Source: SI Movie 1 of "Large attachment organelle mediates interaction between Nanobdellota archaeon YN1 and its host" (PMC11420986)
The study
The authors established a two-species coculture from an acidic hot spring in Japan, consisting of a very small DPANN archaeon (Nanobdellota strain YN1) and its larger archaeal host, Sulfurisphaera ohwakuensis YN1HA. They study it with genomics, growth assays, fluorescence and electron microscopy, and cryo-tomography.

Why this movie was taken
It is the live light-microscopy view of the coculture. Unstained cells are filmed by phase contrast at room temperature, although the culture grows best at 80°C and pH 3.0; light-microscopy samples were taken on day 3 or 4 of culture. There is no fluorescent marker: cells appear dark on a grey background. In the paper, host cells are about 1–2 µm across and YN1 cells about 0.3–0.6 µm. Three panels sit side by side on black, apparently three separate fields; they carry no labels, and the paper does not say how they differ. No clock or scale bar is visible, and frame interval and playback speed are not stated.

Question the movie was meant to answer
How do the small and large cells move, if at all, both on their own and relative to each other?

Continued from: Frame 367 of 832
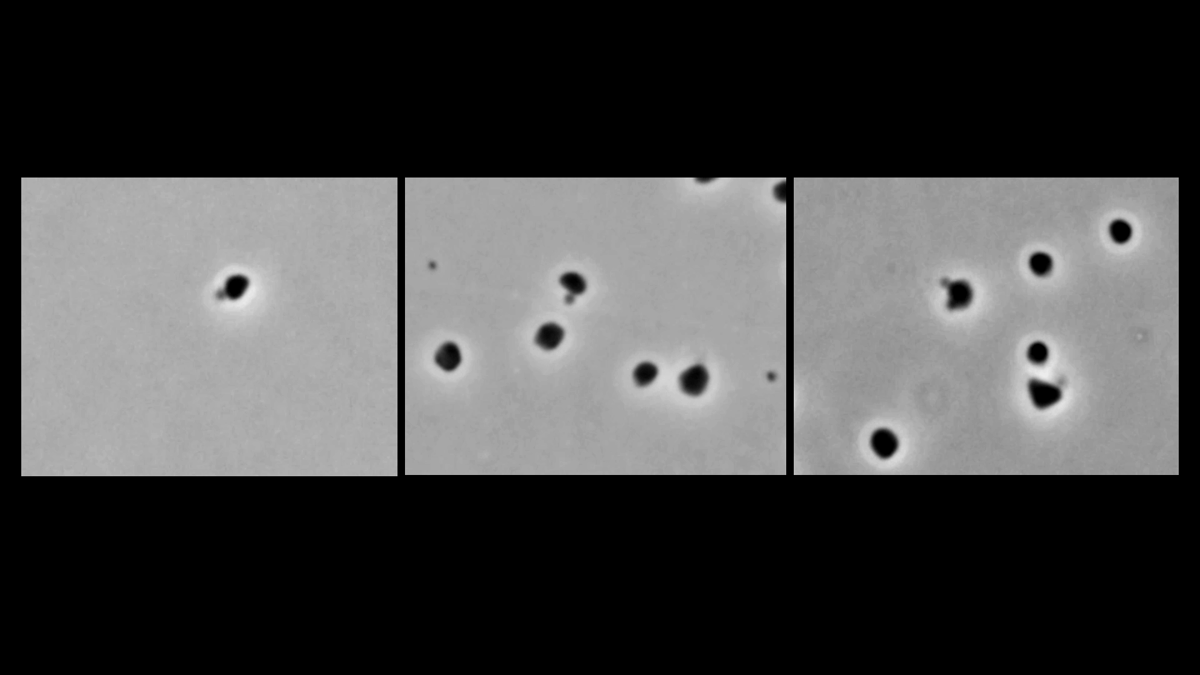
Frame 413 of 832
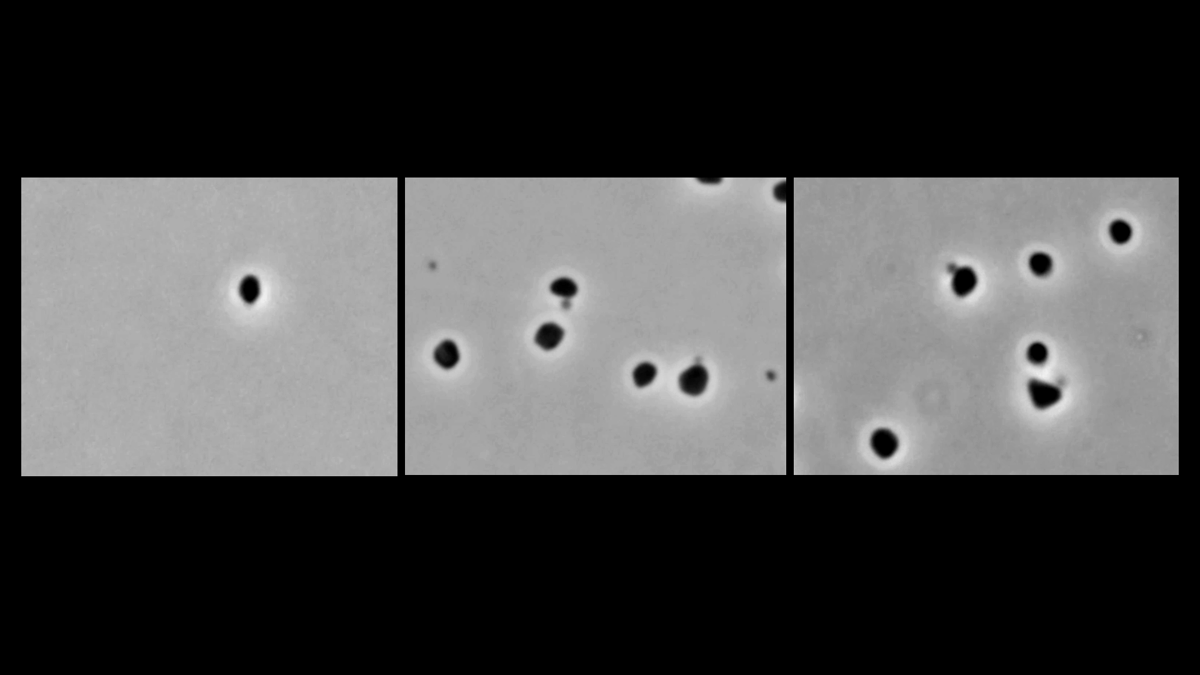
The hosts keep tumbling with their partners attached. In the right field, one small body stands clear of the host while the second repeatedly emerges as a corner on its underside and merges back into the outline. Both shift slightly counterclockwise, about a quarter-turn apart, then the upper one swings back clockwise as the host drifts by less than its diameter. This small, reversing turn again suits Brownian motion. The protruding body neither slides nor lags behind, so its attachment looks fairly stiff.

The left-field host turns counterclockwise by roughly an eighth of a turn. Its partner disappears, briefly returns at the same lower end, then disappears again, probably tucked over or under the cell.

In the middle field, the upper host drifts back toward its still neighbour, its partner rocking beneath it. That host often looks flattened on the partner's side; this could be local deformation at the contact, but tilt or phase halo could mimic it. No transfer, release or swimming is visible, and the free small cells stay put.

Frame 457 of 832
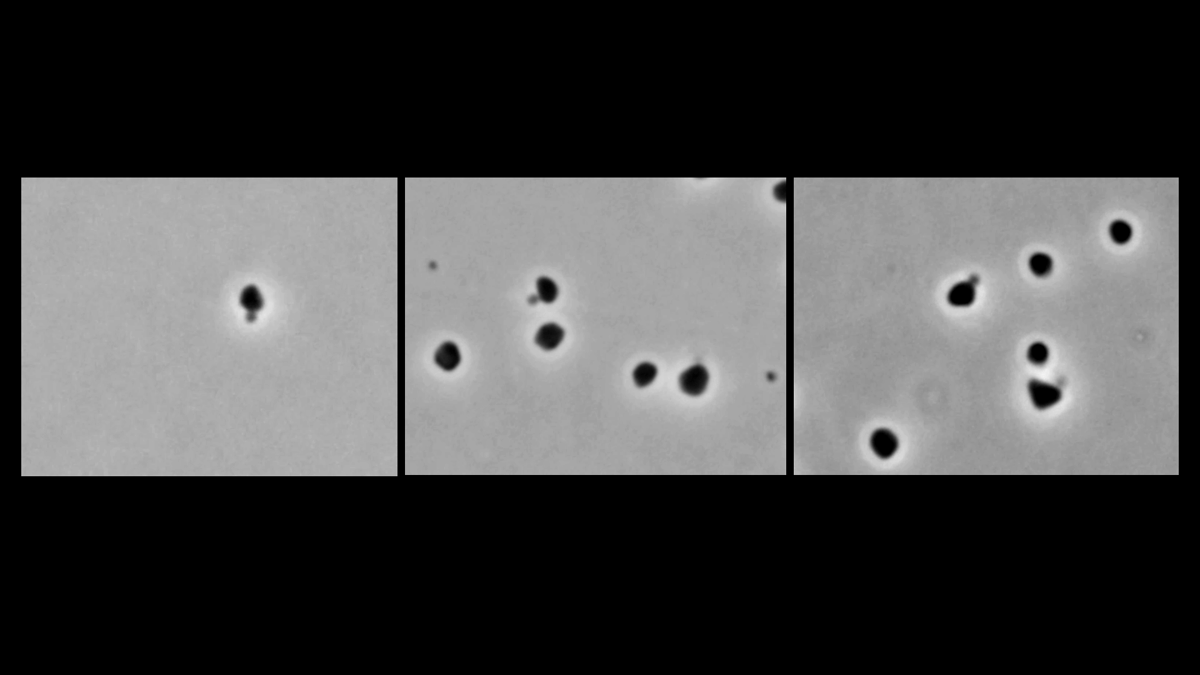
The mobile hosts keep tumbling, each at its own pace, with their partners held in place. In the middle field, the upper host turns clockwise by roughly a sixth of a turn and drifts less than its diameter, and its partner swings from beneath it to its outer flank. The host's flattened side turns with the partner. This makes a body-fixed shape more likely than passing tilt, but a halo where the two meet would also follow the partner, so deformation at the contact is unproven.

In the right field, the protruding body moves clockwise from one upper side to the top and stays there before fading. A corner, probably the second partner, then emerges beneath the host, and finally one body stands out on the opposite upper side. Because of this brief out-of-plane turn, I cannot be sure which partner that is.

The left-field host swings counterclockwise and back, and its partner re-emerges at the same lower end, so it had been hidden, not lost. No run, capture or release is visible.

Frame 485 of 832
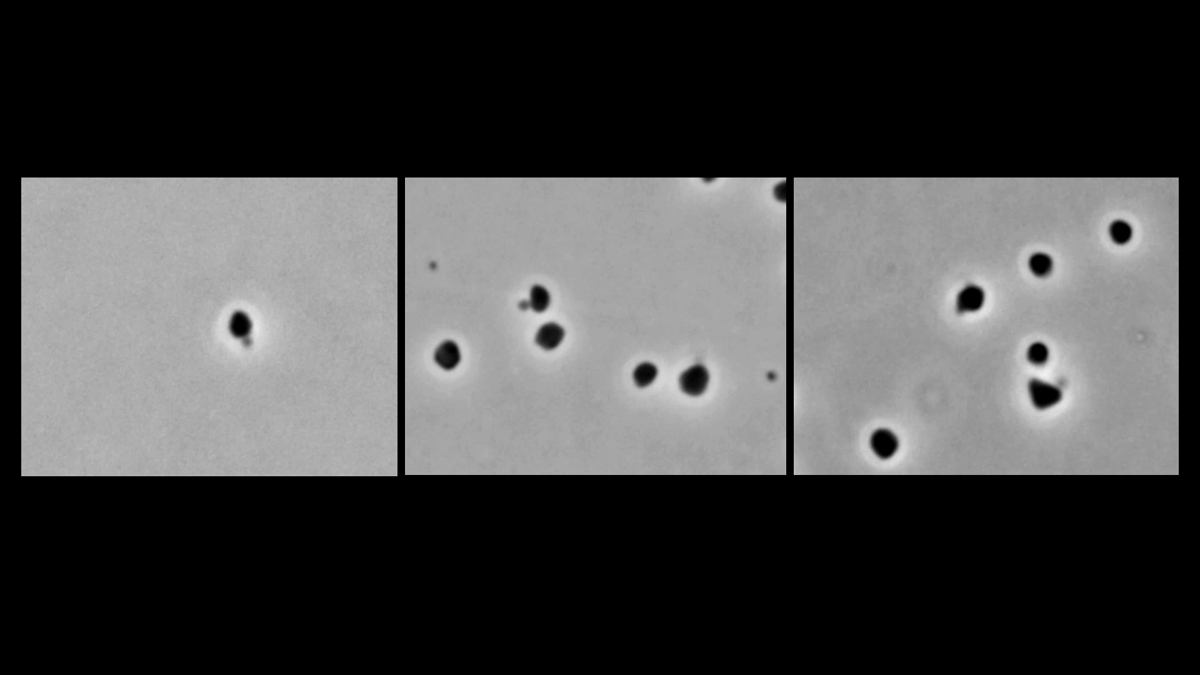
The left-field host again carries its partner through a turn that reverses. The small body first swings counterclockwise from beneath the host toward its flank, merging briefly with the outline on the way. It then stands clear and swings part of the way back, always at the same end of the cell, as a fixed polar attachment predicts. The pair also drifts about one host length, mostly one way but unevenly. The cell's long axis does not stay aligned with this path, so a Brownian excursion is still likelier than swimming, although weak archaellar drive is not excluded.

In the middle field, the upper host drifts closer to its stationary neighbour while its partner rocks on the flank facing away, so proximity has not led to transfer.

The right-field host turns back counterclockwise by about a fifth of a turn. Its protruding body rides from one upper side over the top to the other, partly merged with the outline, and a second body then emerges on the lower flank. For a moment both show, about a quarter-turn apart, so these are probably the same two partners. The free small cells stay put.

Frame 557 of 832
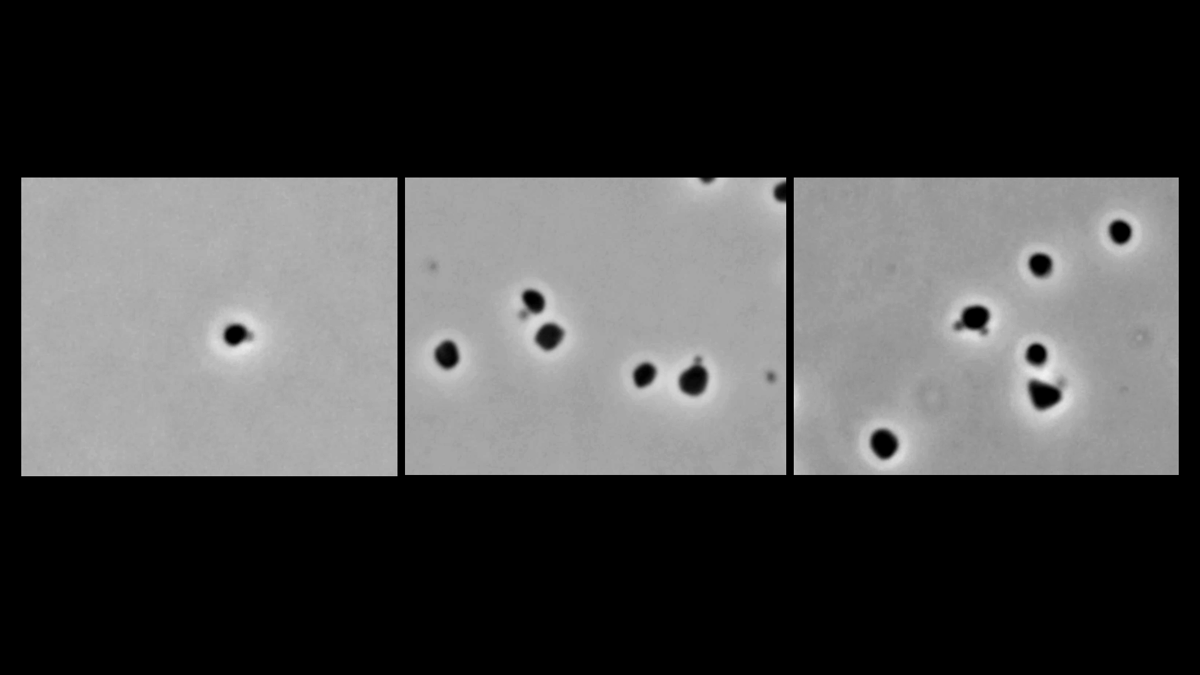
The right-field host turns with both partners in clear view, giving some of the best evidence yet for fixed attachment. It first rocks clockwise, then turns back counterclockwise by nearly a third of a turn, much of it in a late, quick swing. Its small bodies move from the top and flank to the flank and underside, staying roughly a quarter-turn apart. This spacing supports the earlier guess that they are the same two partners, coming in and out of view as the host tumbles. The host drifts by less than its diameter.

The left-field host turns counterclockwise by about a quarter turn, its partner fixed at the same end. In the middle field, the upper host's partner swings from its flank to its lower side without transferring to the neighbour. All three turn the same way overall, but unevenly and with reversals, so Brownian motion still suffices.

A larger, stationary middle-field host shows its top partner clearly again as the free small cells blur, probably a focal change rather than capture.

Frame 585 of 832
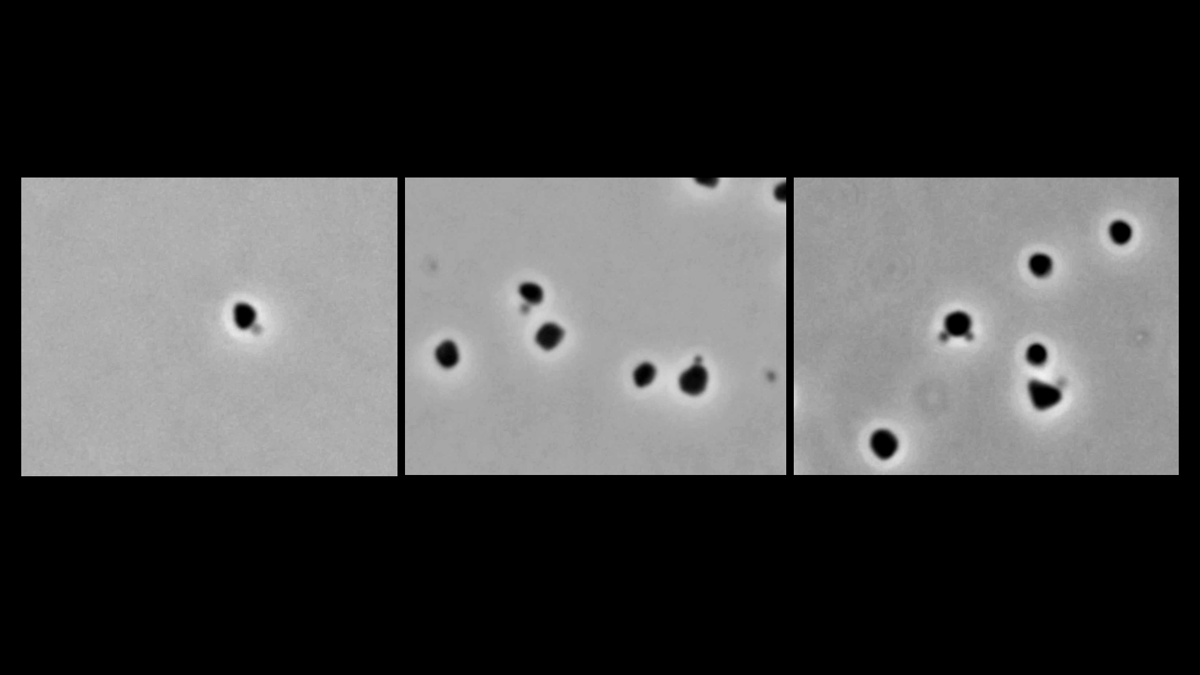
The right-field host reverses again, so the quick counterclockwise swing in the last note was not the start of a sustained spin. It first rocks clockwise by roughly a twelfth of a turn, then swings back counterclockwise by about an eighth as it drifts less than its diameter. Its partners briefly merge into an oval outline, then stand clear of a round one, still a quarter-turn apart. This supports the view that overlap caused much of the shape change. Seen in profile, each YN1 cell lies mostly outside the host, so contact is probably confined to a small patch, although the phase halo hides the junction.

The left-field host turns clockwise by about a quarter turn and then roughly halfway back, its partner fixed at the same end. In the middle field, the upper host moves slightly away from its neighbour, keeping its partner beneath it. These reversals still favour Brownian tumbling. Attached cells on the stationary hosts and the free small cells stay put.

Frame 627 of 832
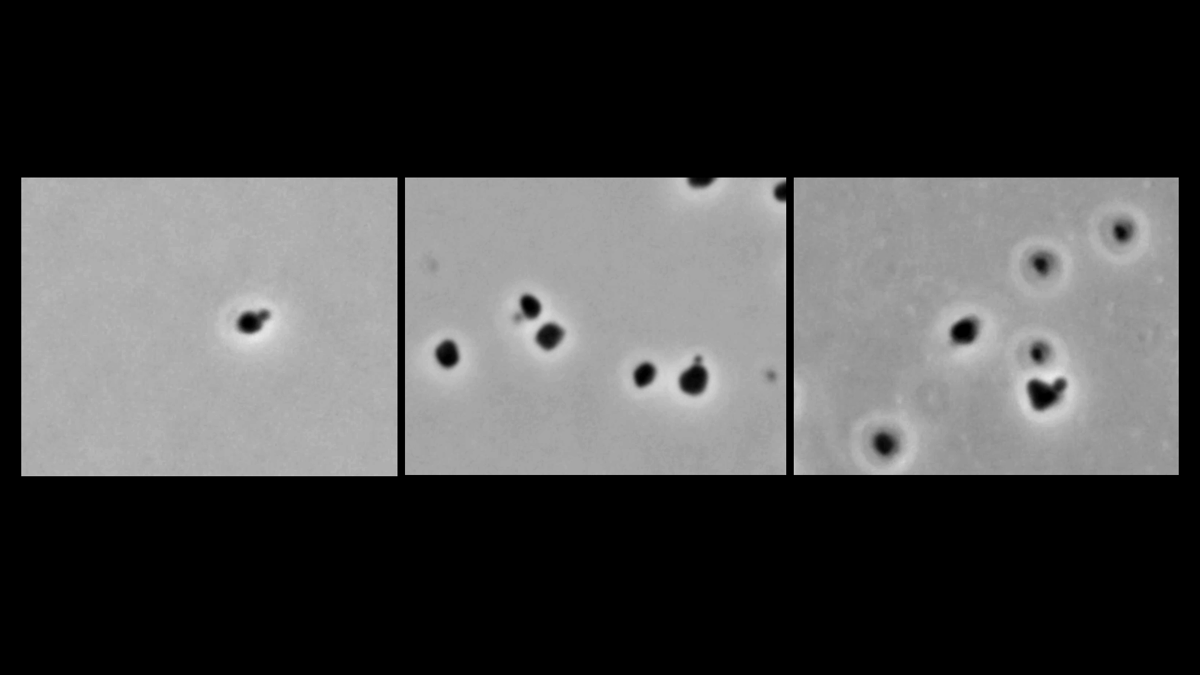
The round host in the right field floats at a different height from its stationary neighbours, which helps explain why it alone tumbles. When the focus abruptly shifts, those neighbours blur together as if stuck on one surface, probably the glass, while this host stays sharper. Before the shift it rocks slightly clockwise and then back, and its two partners then merge into a more elongated outline. Tumbling therefore hid them; they were not lost.

The small body on the angular cell, pale until now, turns dark and distinct in the new plane. It was attached there all along, lying off the level of the stationary hosts, so this is not a capture.

The left-field host turns counterclockwise by nearly a quarter turn, fairly steadily, its partner fixed at one end. It barely travels, so one such turn cannot establish archaellar drive. In the middle field, the upper host closes in on its neighbour while its partner swings clockwise to the outer flank, again without transfer.

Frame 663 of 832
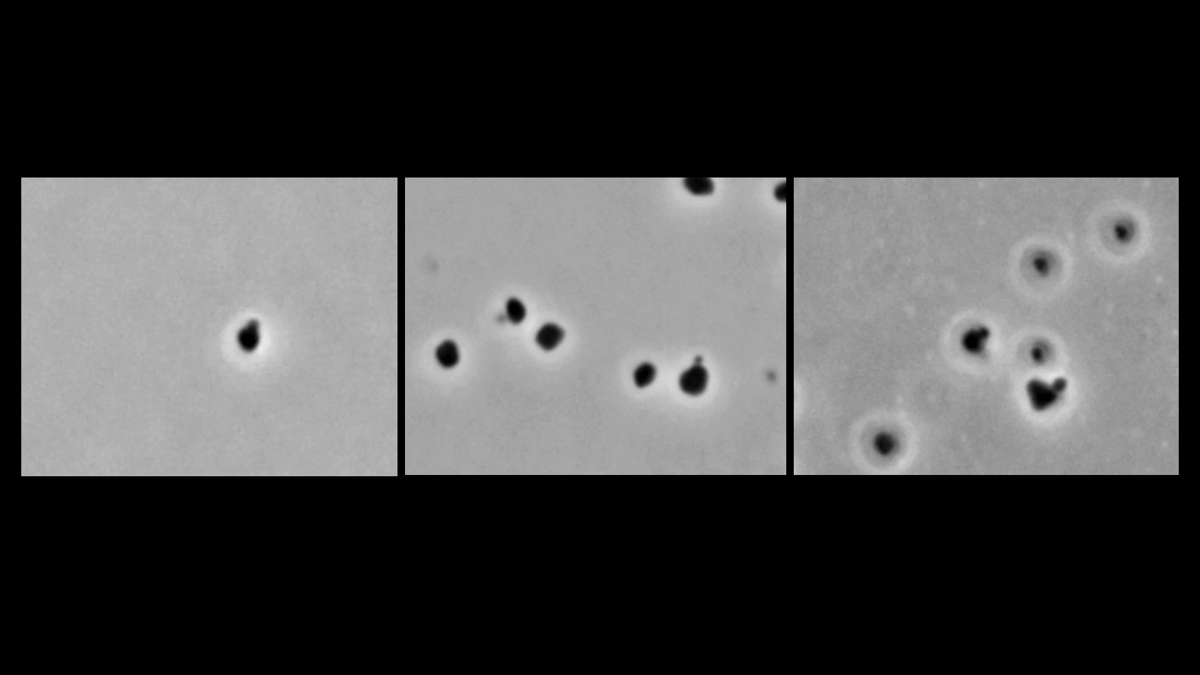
The right-field host keeps tumbling, and its partners come back into view. The host first sharpens, then softens with a broadening halo; the stationary angular cell beside it sharpens and softens in step, so refocusing can explain this and vertical movement of the host itself is not shown. It drifts toward the neighbouring cells by less than its diameter. A faint small body emerges on its upper flank and darkens, and then a fainter one appears lower on the same side, roughly a quarter-turn away. These are probably the two partners hidden in the last note, so they were not lost.

The left-field host continues counterclockwise in uneven steps, by about a sixth of a turn, then swings slightly back with its partner fixed at the same end. The steady turn noted before was therefore not a sustained spin, again favouring rotational diffusion.

In the middle field, the upper host moves away from its neighbour and its partner travels with it, rocking on the outer flank. No release, capture or swimming is visible.

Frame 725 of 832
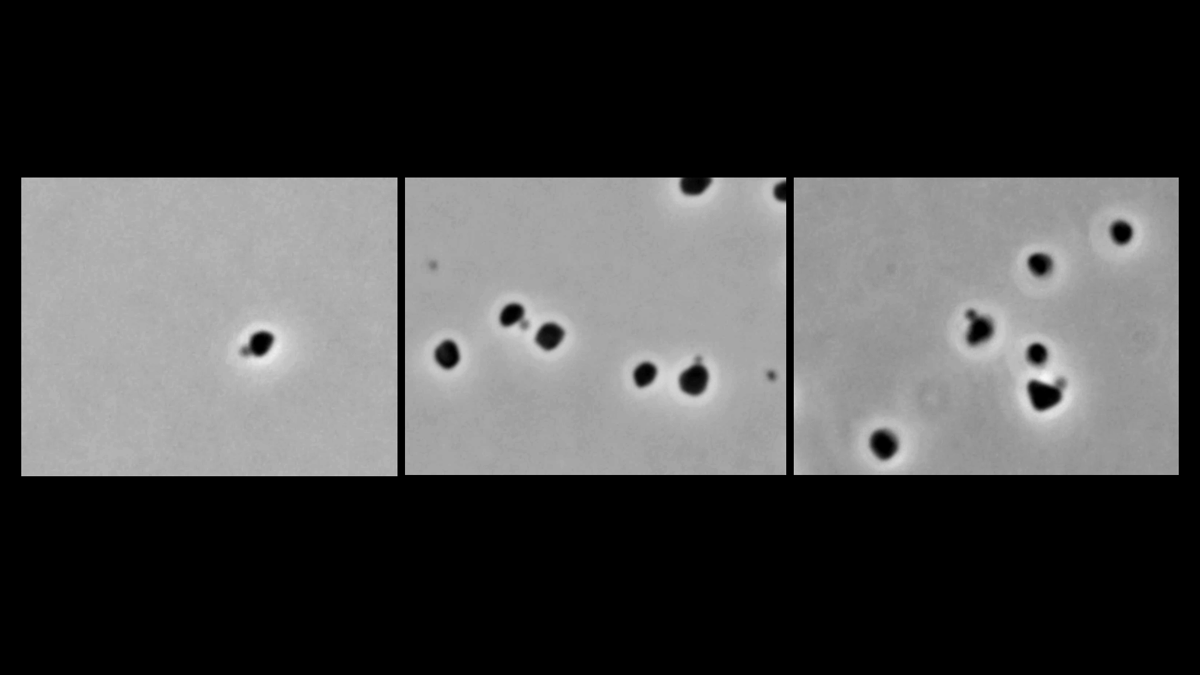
The right-field host now makes its largest turn so far, almost half a turn clockwise. Its two partners swing from the side facing the neighbouring cell, around the underside, to the opposite flank. They stand about a quarter-turn apart when both are clear; one is briefly hidden midway. Neither is shed, so the attachments withstand this fluid drag.

The left- and middle-field hosts instead turn counterclockwise by roughly a third, the former with a small late reversal, each carrying its partner. The middle partner again faces the neighbouring host without visibly transferring.

These turns are more persistent than most, but none comes with a run. Thermal motion alone should turn a 1–2 µm cell by about a radian within roughly a second to a few seconds, so Brownian rotation still suffices; without a frame interval, weak archaellar drive cannot be excluded.

A focal shift back sharpens the stationary right-field hosts and pales the angular cell's partner, supporting their different heights.

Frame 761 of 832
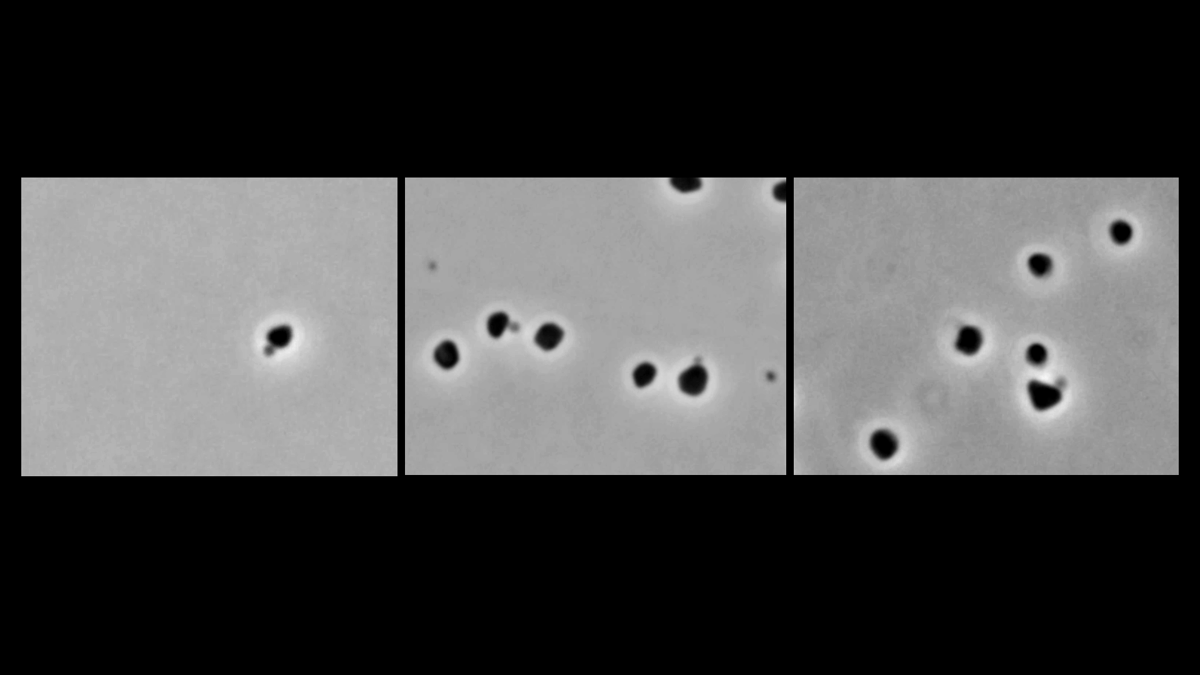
The right-field host does not continue its near half-turn, so that was not the start of a sustained spin. Its clearest partner first swings slightly counterclockwise, then back clockwise, and fades as the host drifts away from its neighbour by less than its diameter. The host's outline becomes rounder while the stationary hosts' focus hardly changes, so the partners were probably tilted over, under or out of focus rather than released.

The left-field host drifts nearly one host length, mostly one way but wavering from side to side. It turns counterclockwise by about a twelfth of a turn with a late reversal, its partner trailing on the same end. This short, uneven drift still suits diffusion, though weak archaellar drive is not excluded.

In the middle field, the upper host moves away from its neighbour and turns slightly counterclockwise. Its partner goes with it, so even facing another host it neither transfers nor bridges. The free small cells remain still.

